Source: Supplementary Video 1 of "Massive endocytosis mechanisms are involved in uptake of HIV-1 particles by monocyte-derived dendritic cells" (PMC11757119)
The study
The authors use live and fixed confocal microscopy, plus inhibitors, to ask which cellular route handles HIV-1 particles after they bind the receptor CD169/Siglec-1 on dendritic cells made from human blood monocytes and matured with LPS.

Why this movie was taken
It is part of the basic description of untreated cells. Living cells on poly-L-lysine-coated dishes were given saturating HIV-1 virus-like particles on ice for 15 min, washed, then filmed at 37°C and 5% CO2 on a spinning disk confocal. Green: virus-like particles carrying Gag-eGFP. Red: CellTracker dye, showing cell volume. Single panel, rendered with the Fiji reslice tool from Z-stacks, so probably a side (Z) view; the exact orientation is not stated. One stack every 2 min; printed clock 0 to 70 min, 36 frames. Scale bar 5 µm.

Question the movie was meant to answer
Where are the particles relative to the cell over time, and does their distribution change, how and when?

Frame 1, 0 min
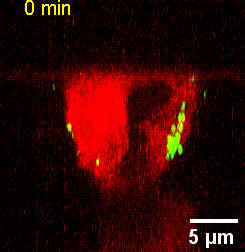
The cell is a mature dendritic cell, a sentinel that LPS has switched to high CD169/Siglec-1 expression. CD169 is a lectin that binds sialylated gangliosides, such as GM3, which HIV-1 carries in its envelope membrane. In other work on mature dendritic cells, particles captured this way gather in a sac-like, virus-containing compartment, often still connected to the surface, from which they can be passed to T cells. Loading on ice lets particles bind while membrane traffic and actin remodelling are largely stalled. Warming releases that block, so the movie asks where one bound cohort goes and how.

At 0 min the particles are still mainly peripheral. Gag-eGFP forms a dense patch and a chain about 6 µm long along one flank, with only a few puncta on the opposite flank and near the narrow end. Single particles are about 0.1–0.15 µm, so the patch must hold many; binding is already uneven, or clustering began before the first stack. CellTracker fills a thick cell body and a thinner arm around a dye-poor space, which could be a large vacuole or a pocket of medium beneath a membrane fold. It holds no evident particles. The broad, flat face probably rests on the dish. Axial blur prevents deciding whether the patch lies on or just beneath the membrane.

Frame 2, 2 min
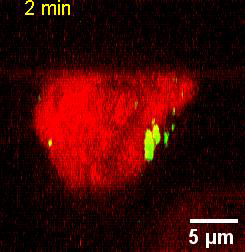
Warming has released the cell's cortex: within 2 min the dendritic cell remodels its shape, and its bound particles gather more tightly without clearly entering. The cell body extends about 3 µm on the flank opposite the main patch, while the thin upper corner on the patch side stays put, as expected if actin pushes one side outward and adhesion holds the other. CellTracker now fills most of the former dye-poor space, which fits a pocket between membrane folds closing better than a stable large vacuole, though a shifted section could also explain it.

The Gag-eGFP chain has shortened into two compact clusters, with a few small puncta strung along the edge toward the corner. The clusters moved 2–3 µm in the same direction as the cell body, so much of this is probably carriage with the cell. They still border dye-free medium at an inward bend of the flank. Actin-driven gathering of CD169-bound particles could explain the compaction, but some particles may simply have left the section.

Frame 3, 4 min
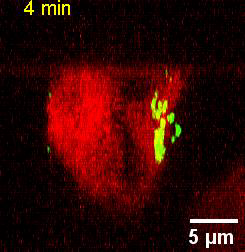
The dendritic cell keeps reshaping and still holds its particles at the periphery, but the tight gathering seen at 2 min has not lasted. Its opposite flank pulls back by about 1 µm, with two puncta still at the edge, while the lower end extends 1–2 µm. Gag-eGFP now spans about 7 µm of the particle-bearing flank as a long patch, a cluster of lumps above it and separate puncta outside the dye-filled cytoplasm. Unbound particles were washed away, so the larger signal probably comes from bound particles carried into this section by membrane movement; the earlier compaction may therefore have been partly a sectioning effect.

The dye-poor space has reopened as a band between the cell body and this flank, so it had not closed for good. Dye now borders parts of the patch on both sides, as expected if a fold is starting to enclose it, but blurred overlap with a thin arm would look the same. Internalization is not yet shown.

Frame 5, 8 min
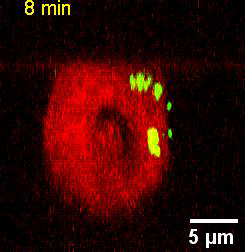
The dendritic cell is rounding up and appears to be wrapping its bound particles in cytoplasm. The thin corner withdraws by about 2 µm, so the broad face shrinks from about 15 to 12 µm, while the indented flank below fills out and the cell grows nearly 2 µm taller, giving an almost oval cell. By 6 min, CellTracker borders the main Gag-eGFP patch on both sides, and at 8 min about 1 µm of dye separates it from the medium. The patch itself moved inward by less than 1 µm, so the cell edge probably advanced around it, as in fold closure. A surface-connected pocket or cell tissue lying above or below this section would look the same.

The cohort is also splitting. The main patch shortens to about 3 µm and stays about 8 µm from the flat face, while the upper lumps leave it and come about 2 µm closer to that face, from roughly 4 to 2 µm. They also shift inward by about 1.4 µm, which the retreating corner could account for; the approach to the face is the first sign of directed gathering. Two puncta remain at the outer edge.

The dye-poor space persists as a central crescent without particles, surrounded by dye, so my earlier medium-pocket reading now looks less likely than an internal structure, perhaps a nuclear or vacuolar border.

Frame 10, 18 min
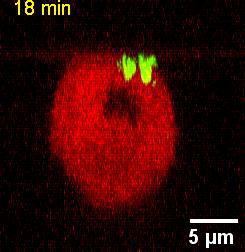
The dendritic cell is gathering its scattered particles at one pole, and it does so in two waves. The flat face lies along a faint dye line that extends beyond the cell, probably the dish surface, so this pole is the dish side. The upper Gag-eGFP group arrives first: by 10 min it sits within about 1.5 µm of the face, then slides along it toward the middle. The main patch stays near 8 µm from the face until 12 min, then travels about 4.5 µm toward it by 16 min and joins the group there by 18 min. Edge puncta move the same way, leaving the flank nearly clear and two clusters 2–3 µm deep. The cohort I called splitting at 8 min has thus converged again.

The cell edge shifts far less, so carriage with the cell cannot explain this. About 1 µm/min fits cortical actin flow carrying CD169-bound particles, as in receptor capping. In other work on mature dendritic cells, blocking actin assembly stopped particles concentrating, whereas removing microtubules had little effect [PMC2515344].

The patch stays bordered by dye while moving, yet ends near the surface with its inner part overlapping CellTracker most. This probably marks a polarized, surface-linked pocket, but closure is unproven. The dye-poor space beneath remains particle-free.

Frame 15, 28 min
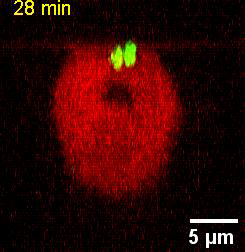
The dendritic cell has largely finished gathering its particles and is now packing them into a compact, persistent store near one face. The ragged clusters become two smooth ovals, each about 1.3 µm wide and under 3 µm deep, and their centres draw from about 2 to 1.4 µm apart without merging in this section. Together they creep 1.5–2 µm toward the middle of the flat face, above the dye-poor space; this is several times slower than the earlier gathering. The flat face, dye-poor space and clusters also shift together by about 1 µm, probably from focus drift.

Slow tightening fits actin holding CD169-bound particles in a folded membrane pocket, although two lobes of one sac, turning in the section, could look similar. Dye flanks both lobes, but their outer ends still reach the face, so the store is not moving deeper and a surface connection remains possible. A few transient puncta at the flank suggest a small ungathered remainder.

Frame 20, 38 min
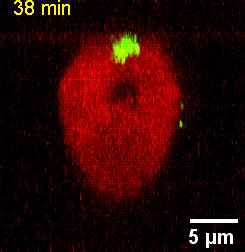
The dendritic cell now joins its two particle lobes into one store, then holds it at the same face. The dye-filled gap narrows by 30 min and is gone by 32 min. The merged Gag-eGFP mass stays roughly 2.5–3 µm across to 38 min, with a ragged outline that changes from frame to frame. Continued cortical tightening of a membrane pocket would draw lobes together like this, but fusion of two pockets or rotation of one lobed sac could look the same.

Gathering probably continues at a low level: a punctum less than 1 µm from the store's edge at 32 min appears closer at 34 min and touches it at 36 min, if it is one particle cluster. Other flank puncta come and go, so stragglers remain bound at the surface.

The store's outer end still reaches the dish-side face and its centre lies only 0.2–0.3 µm farther from the dish than at 28 min, so it could remain surface-connected; nothing here shows sealing. The dye-poor space beneath almost disappears at 32 min but returns, probably a sectioning effect, and remains particle-free.

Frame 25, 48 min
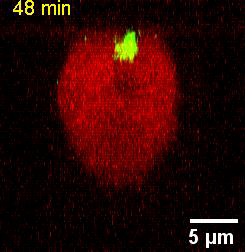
The dendritic cell now maintains its particle store rather than building it: over 10 min the Gag-eGFP mass stays single and at the same face. It becomes slightly narrower, from about 2.9 to 2.5 µm, and lengthens into the cell: measured from the dish line, its inner end reaches about 0.4 µm deeper, to 3.4 µm, while its outer end stays at the face. This fits a membrane pocket being reshaped and drawn inward by the cortex, or a lobed sac turning. A persistent surface connection is plausible, but the frames cannot show whether the pocket is open or sealed.

Stragglers remain. One punctum on the flank lies about 2.4 µm nearer the face at 42 min than at 40 min; if it is the same cluster, its speed matches the earlier gathering flow, but it then disappears and is never seen joining the store. A small punctum beside the store's outer end from 42 to 48 min also stays separate.

The cell's narrow end withdraws by about 1 µm without moving the store, which suggests local anchorage. The dye-poor space gradually fades, either shrinking or leaving the section, without taking up visible particles; it is therefore unlikely to be their destination.

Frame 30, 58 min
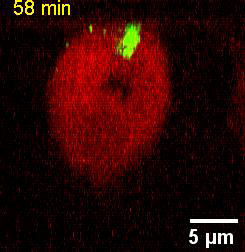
The dendritic cell is still collecting bound particles while its main store stays put. From 52 to 58 min one Gag-eGFP punctum appears to climb the flank by about 5.5 µm toward the dish-side face, at roughly 0.9 µm/min, as in the early gathering. Two puncta already on the face edge closer to the store by 1 µm or less between 54 and 58 min, several times more slowly. This shared direction suggests a cortical flow, probably actin-driven, that persists late and slows near the pole. None visibly joins the store, and matching puncta across 2-min gaps is tentative. Stragglers are therefore still being moved inward along the surface, not simply left behind.

The store narrows to about 2 µm and lengthens to about 3.9 µm. Its outer end is still at the face, so sealing remains unproven, but its inner end now lies almost 4 µm from the dish, about 0.4 µm deeper than at 48 min. It holds its sideways place while the cell body shifts about 1 µm and its narrow end swings about 2 µm, which supports anchorage. The particle-free, dye-poor space clearly returns, so its earlier fading was probably sectioning, not shrinkage.

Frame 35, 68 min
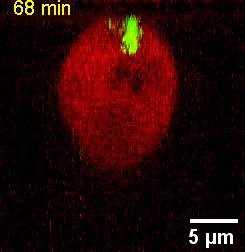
The dendritic cell holds its collected particles in place while the cell body shifts and rounds up around them. The Gag-eGFP store stays about 4 µm long and 2 µm wide. The cell body and dye-poor space slide roughly 1 µm along the face, but the store moves only about 0.2 µm sideways. This strengthens the case for local anchorage, perhaps through cortical actin or adhesion at the dish side. The store, dye-poor space, face and dish line all shift together by about 1 µm, which is focus drift.

Late gathering is now sparse. One upper-flank punctum reaches the face edge by 62 min at about 0.5 µm/min, partly carried by the moving cell, so it travels more slowly than it did on the flank. Another closes to about 1 µm from the store by 62 min, but puncta remain beside it at 68 min and no merger is visible.

The narrow end keeps its distance from the dish, while the cell's base, 2 µm from the dish, narrows from about 10 to under 9 µm. In other work, the basal side of mature dendritic cells also retracts as particles gather near it [PMC10065798]. The store still reaches the face without dispersing, and its inner end gains at most a further 0.4 µm, which favours prolonged retention near the surface over delivery deep inside; whether the pocket is sealed remains unknown.

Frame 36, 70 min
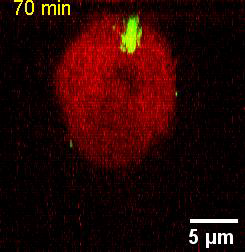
The dendritic cell ends the movie still holding its particles in one polarized store, with a few left on its surface. The store keeps its size and place at the face while the flank bulges outward by about 0.4 µm, consistent with anchorage. Gag-eGFP puncta are stretched along the same axis as the store, so axial blur exaggerates its depth. That blur cannot easily explain the store's growth, because single puncta are no more stretched than before. The dye-poor space remains particle-free.

Fewer puncta remain beside the store, but none is seen merging. A lower-flank punctum lies about 1 µm closer to the face than a faint one at 68 min, and another appears on the opposite flank. The first may be moved by cortical flow or by the bulging edge; the second probably entered the section.

In this cell, bound particles converged in two waves, an upper group by 10 min and the main patch between 12 and 18 min, compacted by 28, joined by 32 and then persisted. Since 28 min the store's inner end has gone from about 2.6 to 4 µm from the dish while its outer end stayed at the face. This favours capping into a surface-proximal pocket that lengthens inward over dispersed endocytosis, but actin dependence and sealing are untested here. The store-bearing face has rounded at its edges but still meets the faint dish line where the store sits, which supports my early guess that it rests on the dish.

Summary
The mature dendritic cell gathers surface-bound particles into one polarized store on its dish side and keeps it near the surface. In other work, CD169 captures HIV-1 through membrane gangliosides, and particles collect in a sac that often stays open to the medium. At 0 min Gag-eGFP particles lie mainly along one flank. During the first 8–12 min the cell withdraws its spread edges and rounds up, and its cytoplasm appears on both sides of the main patch, possibly as membrane folds around it. Particles then converge in two waves. An upper group goes from about 4 µm to within 2 µm of the face between 4 and 10 min. The main patch waits until 12 min, then travels about 5 µm there by 18 min at roughly 1 µm/min, while the cell edge moves far less. The clusters compact by 28 min, become one mass by 32 min, and remain at that face to 70 min. The store slowly narrows and its inner end extends about 1.5 µm farther in. A few puncta persist, and some appear to move poleward late. This resembles receptor capping by cortical flow, followed by retention in a membrane pocket. In other work this concentration needs actin but not microtubules [PMC2515344]. The driving force and any sealing were not tested here.

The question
The movie answers the question partly. Distribution clearly changes: particles spread along one flank at 0 min and lie in separate groups at 8 min. They form two adjoining lobes at one pole by 28 min and one lasting store at 58 and 70 min. Transfer runs from about 4 to 18 min. Location is less certain. The store overlaps CellTracker and reaches about 4 µm from the dish by the end, but its outer end stays at the face, and axial blur stretches it. It is therefore surface-proximal, but an open pocket, a sealed compartment or a surface cap cannot be distinguished. This is one cell in one section, without a membrane marker.

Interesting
1. The upper group and the main patch start on the same flank but leave at different times, from about 4 and 12 min, and late puncta still climb at about 0.9 µm/min. One cell-wide flow starting after a delay does not explain this; the patch may first have been held, perhaps in a fold. The staggered starts are clear; the late tracks are tentative. Track particles in full 3D with an actin reporter, and add myosin II inhibitors before or after gathering.

2. The store holds its place while the cell body shifts, suggesting local anchorage, and the cell's base narrows over the movie. A faint dye line extends beyond the cell at the store-bearing face throughout, so this is very probably the dish side. In other work, particles also gather within a few micrometres of the basal membrane, which retracts as signs of Rho activity fall [PMC10065798]. Whether flow or basal retraction brings particles together is open. Label the dish, adhesions and active myosin, and compare loosely attached cells.

3. A particle-free, dye-poor space lies beneath the store from 28 min onward, though it fades at times. It could be a vacuole or organelle-rich region marking cell polarity, or a chance alignment. Confidence is low. Label nucleus, Golgi, centrosome and endosomes across many cells.

